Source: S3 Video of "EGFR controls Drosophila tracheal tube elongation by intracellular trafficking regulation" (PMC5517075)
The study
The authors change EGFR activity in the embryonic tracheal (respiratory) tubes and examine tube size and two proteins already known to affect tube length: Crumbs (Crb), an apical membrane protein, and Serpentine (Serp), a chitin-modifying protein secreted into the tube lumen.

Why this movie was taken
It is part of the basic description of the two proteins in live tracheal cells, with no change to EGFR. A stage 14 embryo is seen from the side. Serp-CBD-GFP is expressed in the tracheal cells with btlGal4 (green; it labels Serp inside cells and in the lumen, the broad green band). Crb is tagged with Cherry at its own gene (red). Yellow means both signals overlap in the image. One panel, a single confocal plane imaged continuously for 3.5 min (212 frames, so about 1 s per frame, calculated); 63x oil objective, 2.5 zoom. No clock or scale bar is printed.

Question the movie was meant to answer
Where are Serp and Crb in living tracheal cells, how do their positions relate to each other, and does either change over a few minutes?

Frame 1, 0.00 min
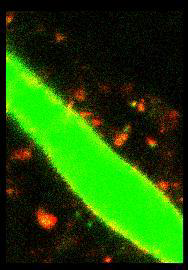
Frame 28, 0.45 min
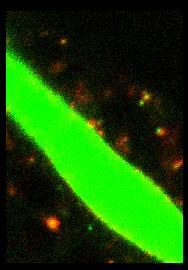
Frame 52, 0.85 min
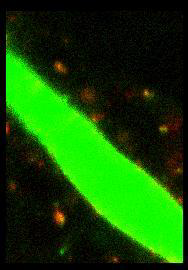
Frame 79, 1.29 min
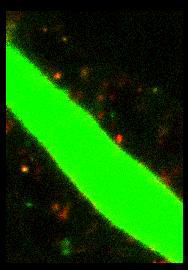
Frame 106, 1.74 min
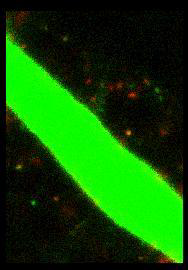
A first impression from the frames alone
One apical station appears to send and receive Crb repeatedly for about two minutes. The notes treat these events separately, but they occur at nearly one place. A Crb body with a small Serp spot is there at the start, dim mixed material remains around 0.85-0.90 min, a bright Crb body is present at 1.29-1.39 min, a Crb carrier leaves inward at about 1.48-1.54 min, a mixed remnant stays, and new Crb gathers before an arm extends along the apical surface at 1.97-2.04 min. Such a place could be a long-lived apical sorting or recycling site. Gaps and the 1.14-1.26 min focal shift mean it may not be the same organelle throughout.

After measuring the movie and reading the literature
One Crumbs parcel leaves an endosome, then returns
In one living fly airway cell, part of a Crumbs-containing body beside the tube wall broke off, travelled an estimated 4 micrometres inward, paused for about seven seconds and came back to the body it had left; this was followed once, and the film does not show that the place is a special two-minute docking station.

First, what is not shown. The proposed apical station lasting two minutes fails its main tests. Its position clusters no more than random placement of 19 episodes (p=0.56 and 0.70), though power is only 37% for four planted events and 92% for six. The wall moves toward the body, and at frames 68-80 lumen width grows from 66 to 80 px as this and two other sites sharpen. The body of frames 1-70 may therefore be another organelle. Fusion, recycling and marker identity cannot be tested in one plane with these labels.

What is seen is one complete trip, in 1 of 2 Serp/Crb movies. At frames 90-94 the Crb body by the wall stretches inward and divides. A Serp-poor Crb carrier leaves and a mixed remnant stays; their red (2210+3603) is close to the body before (5554). The carrier rests about 40 px from the wall in frames 100-107. From 107 it stretches back: the parked place empties over 106-111 while a point near the remnant fills over 107-112. A path kymograph shows one track out and back, and none returning from two neighbours. Red at the remnant then rises to 6436, somewhat more than carrier plus remnant. An arm extends at 120-124 and a faint piece leaves. The first reader's 'new Crb' is most probably the carrier that left about 25 s earlier.

Evidence against. The link at frames 109-111 is up to 11 px per frame and hand-traced. Automatic tracking finds the split and a merge at 10 px links but does not join them, and at 7 px finds neither. About 5 of 21 other bodies also faded then. Image content outside the station changed unusually during the split and outward run, in green, but red was ordinary during the return.

S4 shows a Crb-rich body leaving a mixed body, parking and moving back to the wall, but no return into it. S2 shows a persistent body with tubules. S1 is too slow.

The authors knew this endosome: Fig 6D6-7 and their arrows mark its tubulation. Their model, Fig 7G, draws Crb leaving, not coming back. Kiss-and-run at sorting endosomes is the nearest known behaviour. What is left as new is one traced Crb carrier that leaves, parks and returns: a new case of a known kind, n=1, to be tested in 3D with Rab4, Rab11 and retromer markers.

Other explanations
A. Focus drift and tube movement make ordinary endosomes look like one station. For: fading by frames 48-67, lumen width 66 to 80 px at 68-80, two other sites switching on together, wall moving toward the body. For the split frames: low green correlation at 90-101 outside the station. Against for the return: red correlation ordinary at 107-111 and a continuous path. 75% as main cause of the early gaps and brightening; 12% for the split and return.
B. Chance recurrence of endosomes at one place. For: p=0.56-0.70, other places as busy. Against: low power. 50% for the two-minute recurrence.
C. Specialised apical site (junction, Rab11 compartment, microtubule ends). For: repeated traffic; long-lived apical bodies in S4 and S2. Against: no marker, place not unique. 12%.
D. A different Crb body arrives. For: (119,85) also fades in frames 103-109, and other bodies fade too. Against: no track leaves it toward the remnant, whereas the parked body visibly stretches along the path at 107-109. 15%.
E. Dock and touch without fusion. For: mixed yellow spot and red body stay distinguishable at frames 115-120. Not separable here; about 50%.

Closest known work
Nearest: PMC9359993 (opened, passages): kiss-and-run of Rab5 and Rab11 vesicles on sorting endosomes in worm and HeLa, about 1 frame/s. Same: a vesicle meets a sorting endosome and leaves within seconds. Different: no Crb, no fly trachea; the passages read do not describe a carrier born from an endosome returning to it. What is left as new: one traced Crb carrier that leaves a mixed Crb/Serp body, parks and comes back.
PMC5517075 (source, opened): same endosome and its tubulation; no round trip or kinetics found.
PMC10511057 (opened, passages): Rab4B/MON2 endosomes approach, contact and separate from SNX3 endosomes, with bidirectional movement, in human cells; no Crb.
PMC7090908 (opened, passages): Dynein and MyoV transport Crb apically in follicle cells; no live round trip in passages read.
PMC6283610 (opened, passages): Crb FRAP and slow time-lapse at tracheal junctions.
PMC6399233 (opened, passages): DrICE and Crb/Serp endocytosis.
PMC4873671 (opened, passages): Megalin apical recycling in MDCK, population kinetics.

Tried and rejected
Two-minute continuity of one station: not shown. Uniqueness of the place: not supported; power reported. Synchrony of onsets as proof of refocus: P about 0.25, not relied on. First automatic split/merge tracker: missed the visible split, so its zero round trips count for nothing. Corrected tracker: recovers split and merge at 10 and 13 px links but no same-pair round trip, because the track breaks at the fast step; at 7 px it misses both. Vanishing of the parked body as evidence by itself: rejected, about 5 of 21 others also faded. S4 as a repeat of the full trip: withdrawn. Spliced or repeated frames: none seen. Bleaching: red halves by about frame 71, explains dimming only. Untestable here: z-movement, fusion against docking, marker identity. Drift along the tube is uncorrected before the branch appears.

